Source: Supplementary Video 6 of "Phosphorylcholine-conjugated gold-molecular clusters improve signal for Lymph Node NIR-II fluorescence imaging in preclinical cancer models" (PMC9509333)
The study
The authors make fluorescent gold clusters (Au25) coated with glutathione (Au-GSH), or with phosphorylcholine added (Au-PC), and compare them with the clinical dye indocyanine green (ICG) as tracers for tumour-draining lymph nodes in living mice.

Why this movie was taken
It is one of the Au-GSH recordings, made for comparison with Au-PC. An anaesthetised, shaved female BALB/c mouse, with 4T1 breast tumours on both hindlimbs, receives an intra-tumoral injection of a 4x dose of Au-GSH (about 1.2 mg) while being filmed; this recording concerns the right-side tumour. Single greyscale wide-field view: brightness is NIR-II emission above 1100 nm under 808 nm excitation (70 mW/cm2), reporting mainly the probe. The syringe and needle are visible at the start. Exposure 40 ms, 20 frames per second, total about 67 s; many stored frames are repeats. No clock or scale bar.

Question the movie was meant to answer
Where does the probe signal appear during and after injection into the tumour, how does it change over about a minute, and is a draining lymph node detected?

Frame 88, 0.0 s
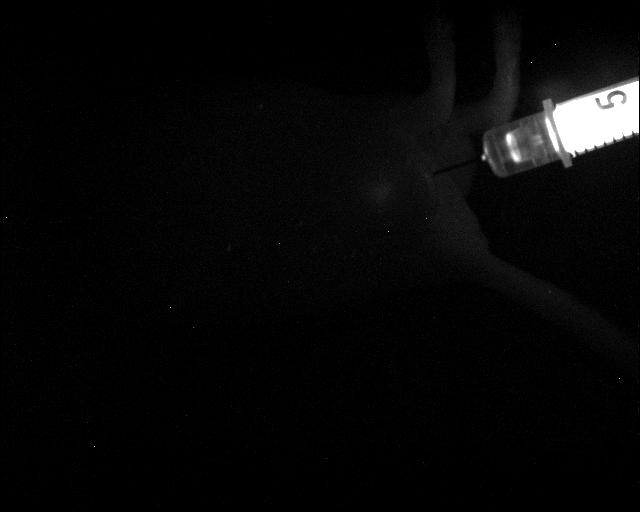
The system is the lymphatic drainage of a 4T1 breast tumour in the hindlimb of a living mouse. Fluid and small solutes in the tumour interstitium either cross into blood capillaries or enter blind-ended initial lymphatics through flap-like junctions between endothelial cells. Collecting vessels then carry the lymph to regional nodes, where sinus macrophages and the node's filtering architecture can hold back tracer. In BALB/c mice, hindlimb lymph runs to popliteal and sciatic, inguinal or iliac nodes, and the inguinal route continues up the abdomen to the axilla (PMC5935665). Tumours complicate this path, since their dense matrix, high interstitial pressure and compressed internal lymphatics leave drainage mostly to vessels at the margin.

The injection will test how Au-GSH distributes under these conditions. Its clusters are very small and their glutathione coat generally limits protein binding, so they may spread quickly and also escape into blood, leaving less for a node to retain.

The tumour is probably just receiving its first probe. The syringe holds almost all of it, while the limbs and trunk emit only faint background, so little probe had reached the body before. A weak, diffuse patch has just appeared ahead of the needle shaft, where nothing stood out during the preceding seconds of needle placement. That timing and place fit probe leaving a tip buried in the tumour, rather than an organ or a node.

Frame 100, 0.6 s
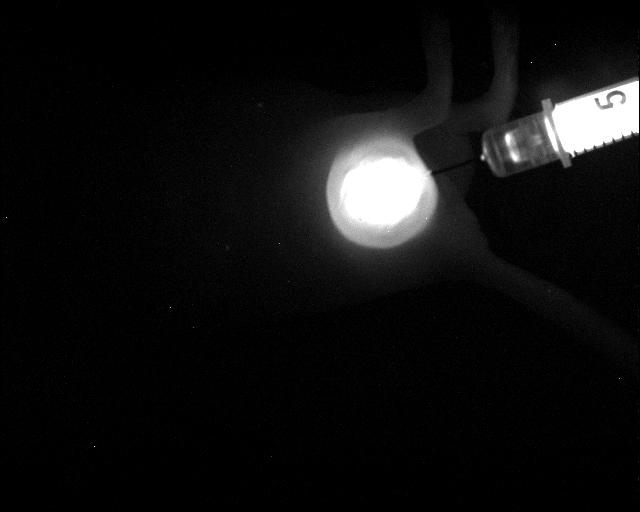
The tumour is now receiving the probe as a pressure-driven infusion. The weak patch ahead of the needle brightens from 0.0 to 0.3 s, then becomes a saturated depot by about 0.5 s, far too fast for diffusion across millimetres of tissue. It therefore marks probe emerging from the needle tip buried inside the tumour.

The saturated core keeps widening to 0.6 s and reaches the needle entry, where a small bright point suggests some probe flowing back along the track, a low-resistance route out of dense tumour matrix. The dimmer rim around it keeps a sharp, nearly fixed outline, so it is probably the tumour's own contour lit by light scattered from the core, not an advancing front of probe.

The flank nearest the tumour brightens at the same time while the more distant trunk does not, more consistent with scattered light than with blood-borne probe. No lymphatic vessel or separate node is visible, though glare could hide one beside the tumour.

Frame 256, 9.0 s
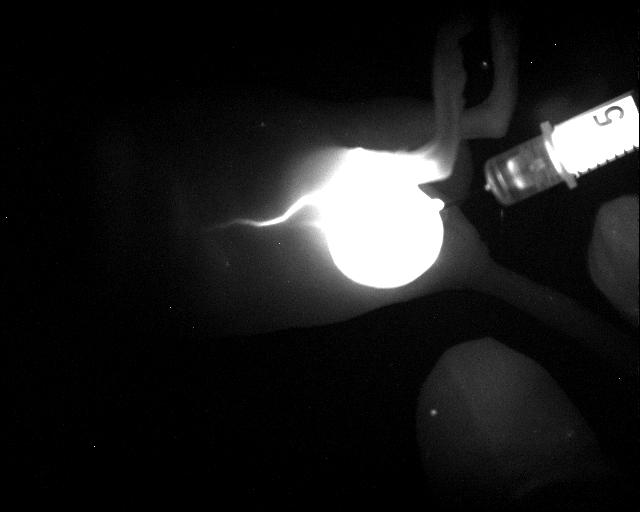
The injected pressure is now forcing probe out of the tumour, and some has entered a channel that looks like a collecting vessel. The saturated depot fills the tumour outline by 2.0 s, supporting the earlier reading of the rim as the tumour's own contour. The first outlet to show is a short, narrow streak at the back-side margin, visible from about 2 s; its sharp edges suggest a small marginal vessel rather than glare, though a skin crease lit by the depot is possible. Probe then breaks out at the thigh-side margin by 3.4 s and spreads with streaky edges along the limb base, probably through loose tissue around the tumour. The bead at the needle entry grows, consistent with backflow.

From about 5.7 s a narrow track emerges from the headward margin, and by 9.0 s it has advanced roughly a tumour diameter, winding and tapering. A confined, steadily moving front favours a marginal lymphatic, filled faster than diffusion could manage. In mice, flank lymphatics run from the inguinal node, lower abdomen and lower back toward axillary nodes, partly beside blood vessels (PMC5935665), so a vein cannot be excluded. No separate node is evident, though glare could hide one close to the tumour.

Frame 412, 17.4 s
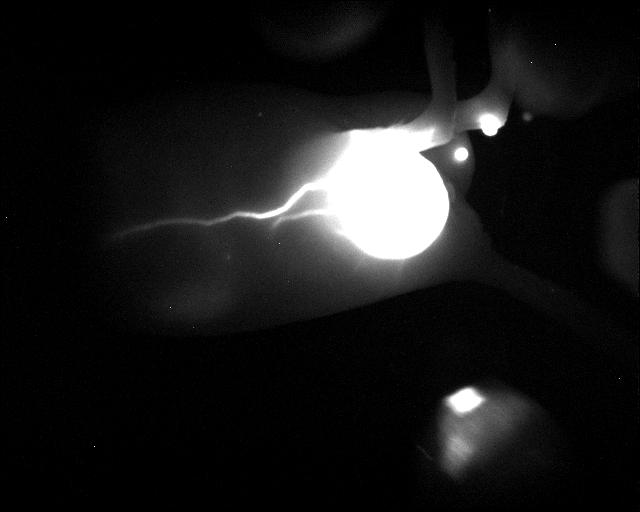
The tumour's outflow quickens as the infusion ends. The flank channel's front covers nearly another tumour diameter between about 9.0 and 10.6 s, faster than before and still advancing as the needle comes out at about 10.0 s. It then reaches the headward limit of the lit field, where the whole trunk fades into darkness. The channel behind brightens until about 12 s and holds steady, so its true front and any axillary node may lie out of view; a stop in flow cannot be inferred. A second, shorter channel fills from the same margin, showing more than one exit route.

A bead of probe swells at the puncture, consistent with interstitial pressure driving backflow. It disappears at about 13.5 s, when the returned needle touches it, while the depot stays saturated. The spots on the foot-side limb and perineum appear with the withdrawal, so they are probably spilled drops, not nodes.

From about 11.6 s a faint, diffuse patch also emerges toward the back at mid-trunk and keeps brightening. Its position suggests the right kidney, which would mean probe has already reached blood; injected into a vein, glutathione-gold clusters light the renal cortex at once (PMC13220870). The rest of the trunk brightens more gently as the depot's glare stops growing, also hinting at probe in circulation. Early blood entry would keep the venous reading of the channel open.

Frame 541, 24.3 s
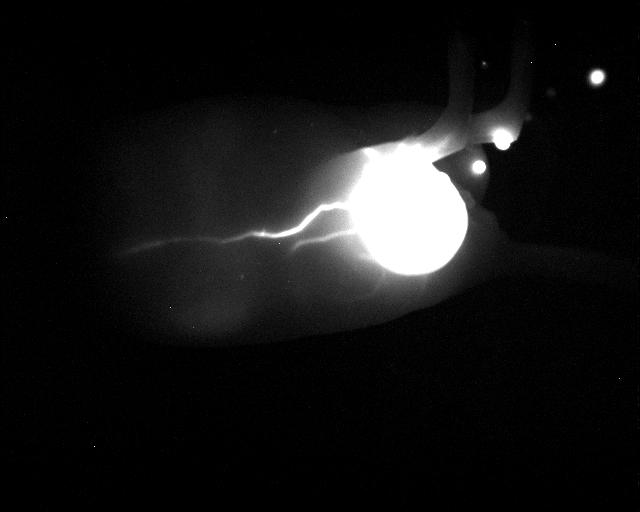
The tumour is draining through several marginal routes at once. When handling stretches the limb at about 18.5 s, short branches show around the saturated depot: a hook near the two flank channels, a streak toward the back and fine lines on the thigh side. They fade back into the glare once the limb is released, so they were probably already filled rather than newly opened. Some could be small veins or probe in tissue planes.

The main flank channel now begins to clear from its middle. The midsection falls to about a third of its contrast between 21.7 and 24.3 s, while the stretches next to the tumour and at the far end stay bright. Most of this happens after the body has settled, so posture is a minor part. Clearing that starts near the tumour and spares the far end suggests unlabelled fluid displacing probe headward, so the vessel probably still flows. No node appears within the lit field.

A bright drop beside the mouse stays put while the animal moves, confirming spillage and supporting that reading for the spots on the limb and perineum. The mid-trunk patch moves with the body, so it is internal or on the skin; kidney remains likely but unproven. A second, fainter glow has joined it toward the belly, making a band across the trunk. A kidney would not lie there, so the belly part is more likely liver or bowel.

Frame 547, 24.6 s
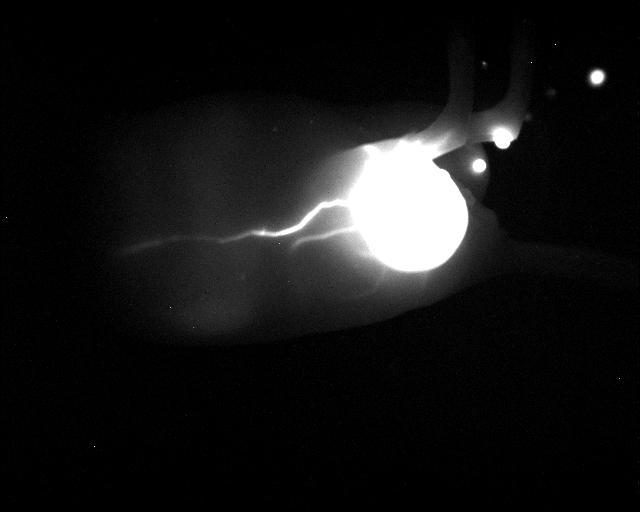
The tumour's drainage did not measurably change over these 0.3 s; what moved was the animal. The tumour and hindquarters shift briefly at about 24.5 s and have almost returned by 24.6 s, while the spilled drop beside the mouse stays still and the far end of the flank channel barely moves. A twitch this brief, which reverses itself, is probably one slow breath of an anaesthetised mouse rocking the body, and a similar jolt about 2.2 s earlier fits that. A light touch or a muscle twitch could do the same.

The two flank channels keep their length and brightness pattern through the movement, and the fine branches on the back side of the tumour soften and then reappear with it. In other settings, breathing and tissue movement help propel lymph through valved collecting vessels, but a single cycle yields no visible advance here. That does not mean the channel is still: a steady stream of probe would look the same, and the slow clearing of its midsection spans this moment. Still no node stands out.

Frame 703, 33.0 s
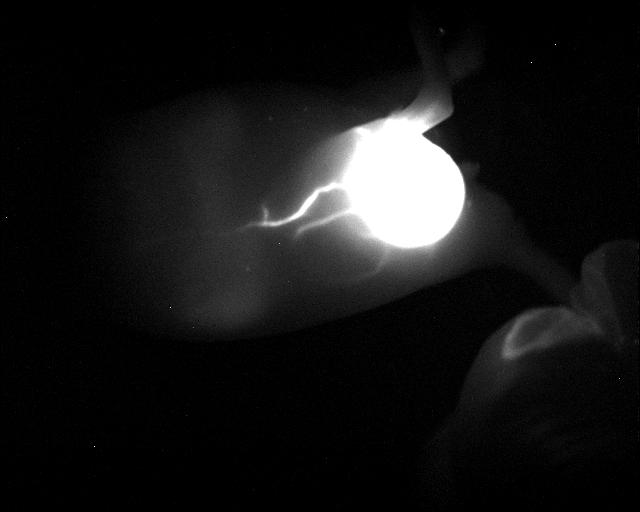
The main flank channel is losing its far half while the stretch next to the tumour stays bright. The midsection had dimmed first; now the far end follows, losing about a third of its contrast between 24.6 and 27.4 s, before the tail is handled, so posture cannot be the main cause. By 33.0 s only a faint trace remains beyond a sharp transition. There a short side branch appears by about 26 s and lengthens, so probe also moves locally.

This order of clearing, from the branch region toward the armpit, shows probe being carried headward rather than standing still. Probe supply to the far segment probably fell as the injection pressure faded, while flow swept out what was already there. In a lymphatic, contraction and valves could pass it onward; in a vein, unlabelled blood joining near the branch could wash it out. The movie does not separate these, and no node lights up within the lit field as the segment empties.

The limb, perineal and loose spots vanish during handling that looks like wiping, strengthening the spillage reading. The mid-trunk patch and its belly-side companion persist and no longer brighten much, the former still compatible with kidney.

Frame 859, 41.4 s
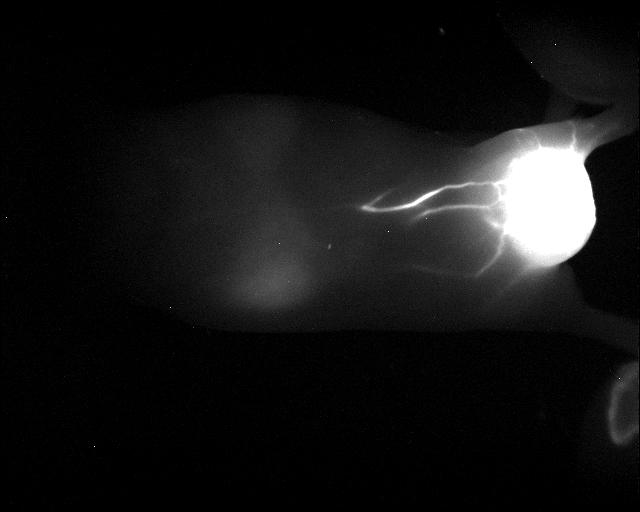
The tumour is feeding a whole set of peritumoral vessels, and pulling the limb and rolling the body bring them out of the depot's glare. By 41.4 s the two flank channels trace back to fine interconnected branches at the headward margin. The faint arc on the back side sharpens into a third channel that bends headward, and short lines cross the thigh side. Their narrow, branching form argues against loose tissue planes for most of them, but lymphatics and small veins remain hard to separate. The third channel appears longer, through further filling or simply because stretching flattens the skin.

The main channel still ends brightly at its side branch. That branch swings to a sharper angle as the skin is pulled, and the emptied segment beyond does not refill. No node appears there.

The mid-trunk patch becomes compact and bright when the back turns into view and spreads out when it turns away, as expected for a kidney lying under the back. The fainter glow at 38.6-40.0 s lies on the belly side at the same level, where the opposite kidney would not be seen from this flank. It is more probably liver or bowel holding blood-borne probe.

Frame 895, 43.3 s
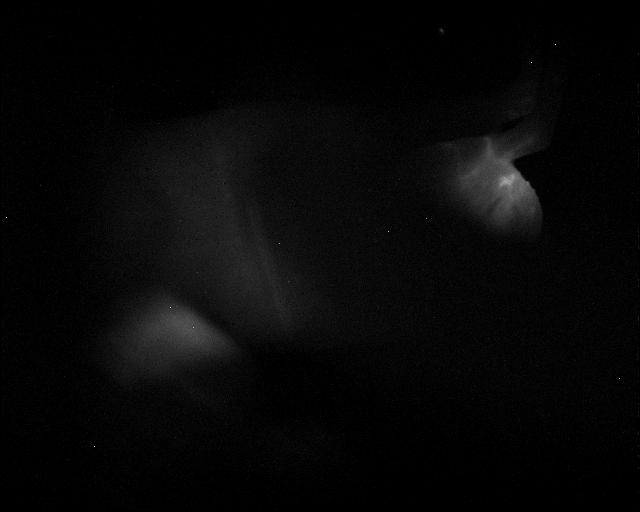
The tumour almost certainly kept its probe load: its sudden dimming by 43.3 s is too fast for any drainage or clearance. The flank channels and mid-trunk signal are veiled at the same moment, so something, probably the handler's hand or a cover, is blocking light to or from the mouse. The patch beyond the body outline, with its sharp oblique edge, is probably part of that object rather than a node or organ. In the reduced light, the depot stops saturating and shows a small intense spot with radiating streaks, perhaps probe concentrated near the puncture or in superficial vessels, though uneven shading could contribute.

Up to 43.0 s, as the limbs are repositioned and released, the flank channels keep their branching pattern with no clear advance. The third channel remains visible too, so stretching alone did not create it. As the body rolls, the back-side and belly-side glows reach similar brightness and join as a band across mid-trunk. Two different organs, probably the right kidney and liver or bowel, fit that arrangement better than paired kidneys, and both would need probe to have reached blood. No node emerges.

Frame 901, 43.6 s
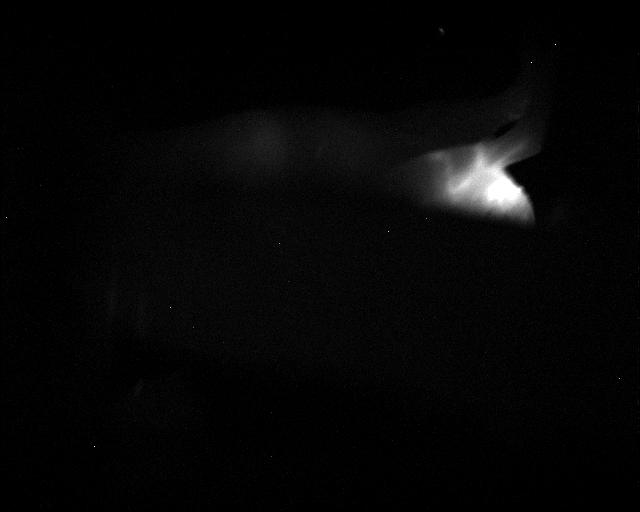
The tumour still holds its probe and its marginal vessels are still filled, confirming that the dimming was an obstruction. The tumour disappears entirely at about 43.5 s, then returns by 43.6 s with a saturated core and branching lines at its headward margin. No drainage process could empty and refill it in a fraction of a second.

While the tumour is hidden, a wedge of the mouse's back stays exposed and the mid-trunk patch still shines there, in the same place as just before the covering. It therefore emits light of its own rather than relaying the tumour's, as a kidney holding blood-borne probe would. The bright shape outside the body has changed and moved, so it belongs to the object, probably a hand.

The saturated core lies close to the small intense spot seen in weaker light, although the partial shadow shapes both, so it may not mark the greatest concentration. The main flank channel's outer course remains hidden, so its flow cannot be judged. By 43.6 s only the belly side of the trunk is exposed, and the patch there is the belly-side glow, not the kidney. No node is identifiable in the exposed part.

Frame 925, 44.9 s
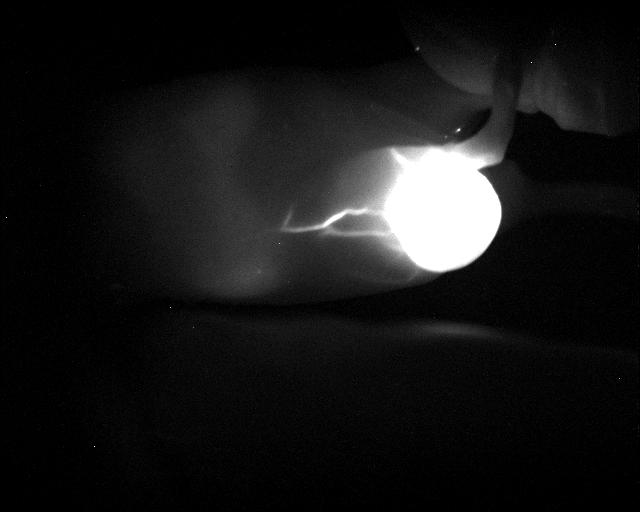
The tumour's outflow vessels have kept their filled pattern through the obstruction, and the fuller view shows how they lie. As the body rolls back into the light, the second flank channel can be followed from the tumour margin almost to the main one. The two may merge into a single trunk, which would fit flow away from the tumour, but collecting lymphatics and veins are both built this way and a small gap could be lost in the glare.

The main channel still ends near its side branch, with at most a faint trace beyond, so the emptied segment has not refilled despite the handling. The vessels' blurring at 44.5 s is motion, not leakage. The tumour remains saturated, so loss of probe from its core cannot be judged.

The diffuse mid-trunk glow returns first on the belly side and then also toward the back as the body rolls, again as two regions, the latter compatible with kidney. The elongated, beaded glow beneath the body lies outside the flank on an object, probably the handler's hand with probe residue. No distinct node appears along the exposed route.

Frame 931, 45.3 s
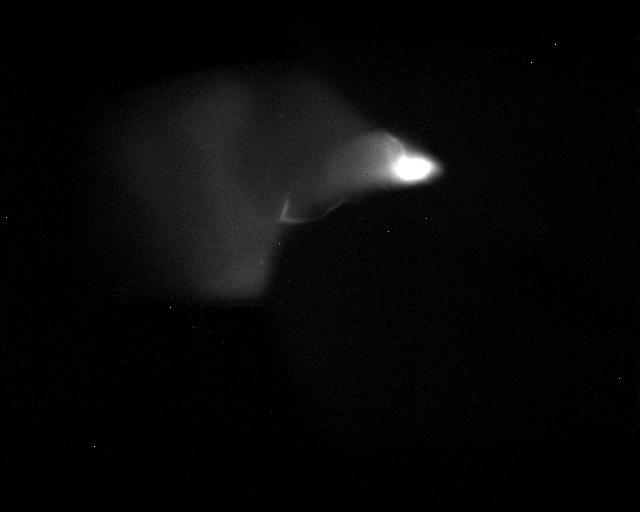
The covered tumour acts as an accidental control on where the trunk signal comes from. At 45.0 s, probably behind the handler's hand again, the depot is almost entirely hidden and the glow around the limb base collapses, so much of that glow was light scattered from the depot. The back-side and belly-side glows dim only by about a tenth to a sixth. They therefore emit locally, probably from Au-GSH that reached the right kidney and liver or bowel through blood, although other organs remain possible. The headward trunk between and beyond them also keeps nearly all its light, several times brighter than before the injection, which suggests probe circulating through the whole body. This largely rules out the scattered-light alternative raised earlier.

The main flank channel and its side branch also stay visible without the depot's glare, so they hold probe of their own. The segment beyond remains empty, and no node appears in the exposed flank, though the tissue beside the tumour is covered.

By 45.3 s the thigh-side margin is partly back in view. The compact saturated spot there is shaped by the gap, so such spots do not mark where probe is most concentrated.

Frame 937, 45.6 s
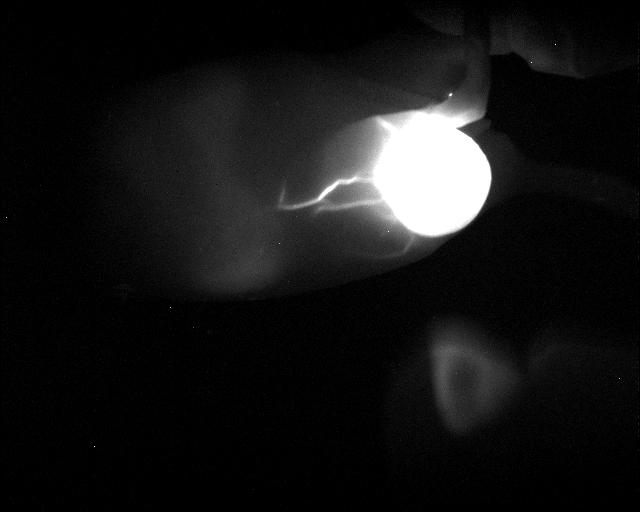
The tumour's outflow vessels are unchanged over this fraction of a second; the shifting obstruction repeats the masking test from the other side. At 45.4 s the tumour is hidden but its headward flank is exposed, and both flank channels stay bright and sharp, so they carry their own probe, with little visible leakage. When the depot returns, saturated, by 45.6 s, the mid-trunk glows do not brighten, again supporting local emission, probably from the right kidney toward the back and another organ toward the belly.

The main channel is brightest before the point where the second channel approaches it and dimmer beyond. Unlabelled fluid may dilute the probe there, or the vessel may run deeper. The second channel ends in a faint, short hook beside it, so a merger is possible but unproven.

The third channel and thigh-side streak reappear with the depot. The far segment stays empty, and no node shows in the uncovered flank, even without glare, although tissue closest to the tumour was hidden.

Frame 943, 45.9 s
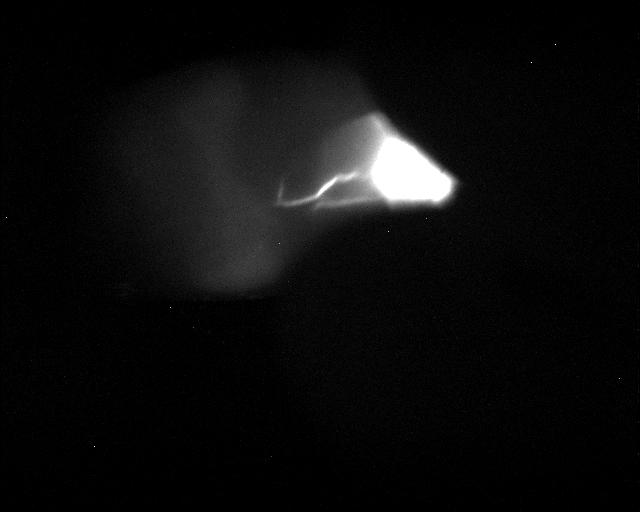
The tumour's outflow pattern is unchanged over this fraction of a second, but the third channel now passes the masking test too. When the obstruction hides the tumour at 45.7 s, the arc on its back side stays visible as a faint line, so it carries its own probe rather than only light scattered from the depot. It is much dimmer than the two flank channels, probably because it holds less probe or runs deeper.

The mid-trunk glows again barely change, still fitting a kidney and a belly-side organ supplied through blood. The limb-base glow fades as the depot is hidden, so it depends largely on that light, although shading could contribute. The ring beneath the body goes because it sits on the moving object, probably a gloved fingertip with probe residue.

By 45.9 s the tumour's headward part is saturated again, its straight edges set by the gap. The main channel and side branch persist without refilling the far segment. No node stands out in the exposed flank.

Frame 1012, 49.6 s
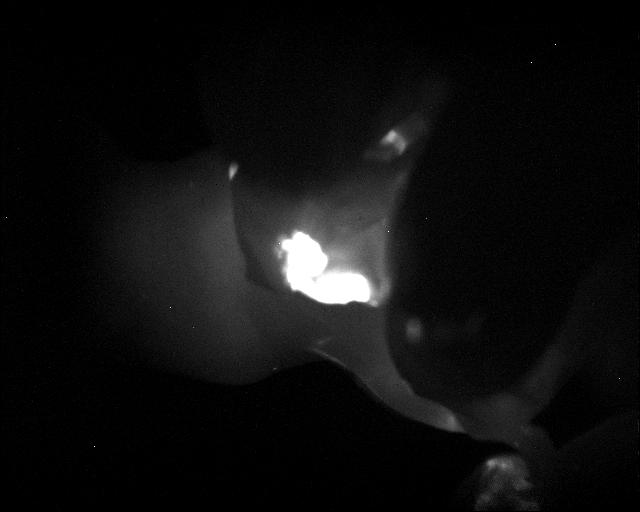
The tumour's drainage now shows its first plausible node. As the mouse is turned belly-up and the limb extended, a compact, soft-edged focus emerges at the groin, headward and toward the midline of the depot. It is faint at 46.5 s, about three times brighter than its surroundings from 47.7 to 49.0 s, and moves with the tissue. Two thin vessels along the inner limb converge just short of it, as afferent lymphatics entering a node would, though no link is visible. In BALB/c mice a superficial medial vessel runs from above the ankle through the thigh to the inguinal node (PMC5935665), which fits this position better than the popliteal or sciatic nodes. A vessel diving deeper or a small pocket of probe remains possible. Its apparent brightening may reflect extension bringing it nearer the surface or out of the depot's glare, rather than filling.

The earlier absence of a node was therefore probably partly a limit of viewing angle. Sharp specks near the tail base and other limb look like surface residue, unlike this blurred focus. The main flank channel and its side branch are still seen edge-on at the flank fold.

At 49.6 s an object covers the tumour and focus. The saturated, ragged patch lies away from the limb, so it is probably probe on a wipe or glove rather than sudden spread.

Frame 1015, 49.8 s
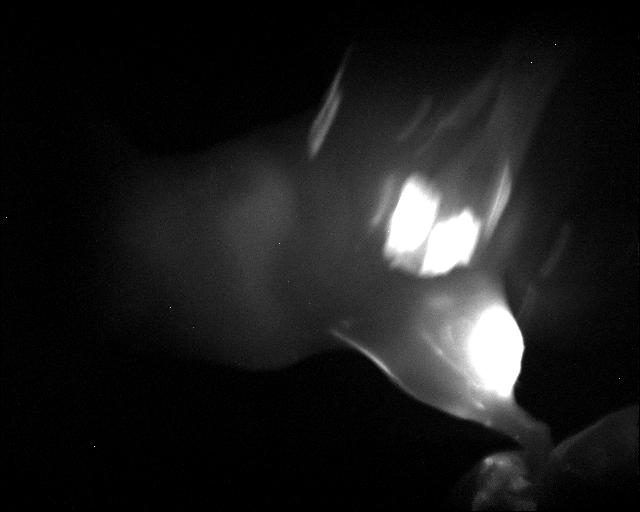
The tumour still holds its probe, and its groin focus survives the brief covering: as the object lifts, the saturated depot returns with a soft, dim patch headward of it, close to where the candidate node lay. Reappearing in the same tissue favours a real structure, such as a node or a deep vessel segment, over residue on the skin. It looks no brighter than before, so there is no sign of filling, and some of its light may be scattered from the depot.

The oblique thigh vessel is visible again, still without a traceable link to the focus. A line along the flank fold, faint while the tumour was covered, brightens as it is exposed. It lies where the main flank channel and its side branch were seen as the mouse was turned, so it is probably that channel viewed edge-on, with some added depot light.

The two saturated blocks move and streak with the object while the tumour stays separate, confirming contamination on a glove or wipe.

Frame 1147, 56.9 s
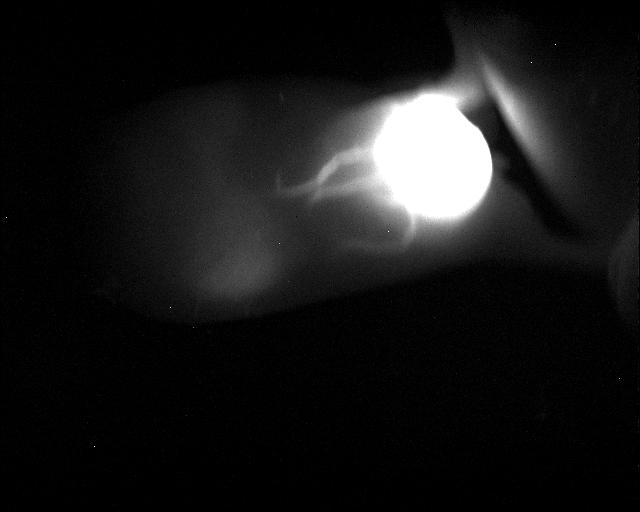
The tumour keeps feeding the same outlets, and the candidate node outlasts a wiping of the skin. A contaminated object sweeps over the groin until about 51 s and removes specks near the tail base, yet the focus remains from 51.2 to 52.8 s, so it lies within the tissue. It is now broader and weaker, about twice its surroundings rather than three times, probably because the limb lies differently and the depot's glare is closer. A sharp branching thigh vessel still ends just short of it. This favours a small node with its afferent lymphatic, although a vessel turning deeper could look the same. The focus cannot be identified once the mouse is rolled onto its side by 53.3 s, probably because tissue or depot glare hides it, so filling or retention cannot be judged.

The side view brings back the two flank channels, still ending at the side branch with no refilling beyond. Their wider, softer look by 56.9 s is probably defocus as the body is lifted and turned, rather than dilation or leakage. The third channel again bends headward from the tumour's back side.

The mid-trunk patch becomes compact and brighter as the back turns into view, as expected for a kidney lying nearer that surface; added accumulation cannot be separated from this change of angle.

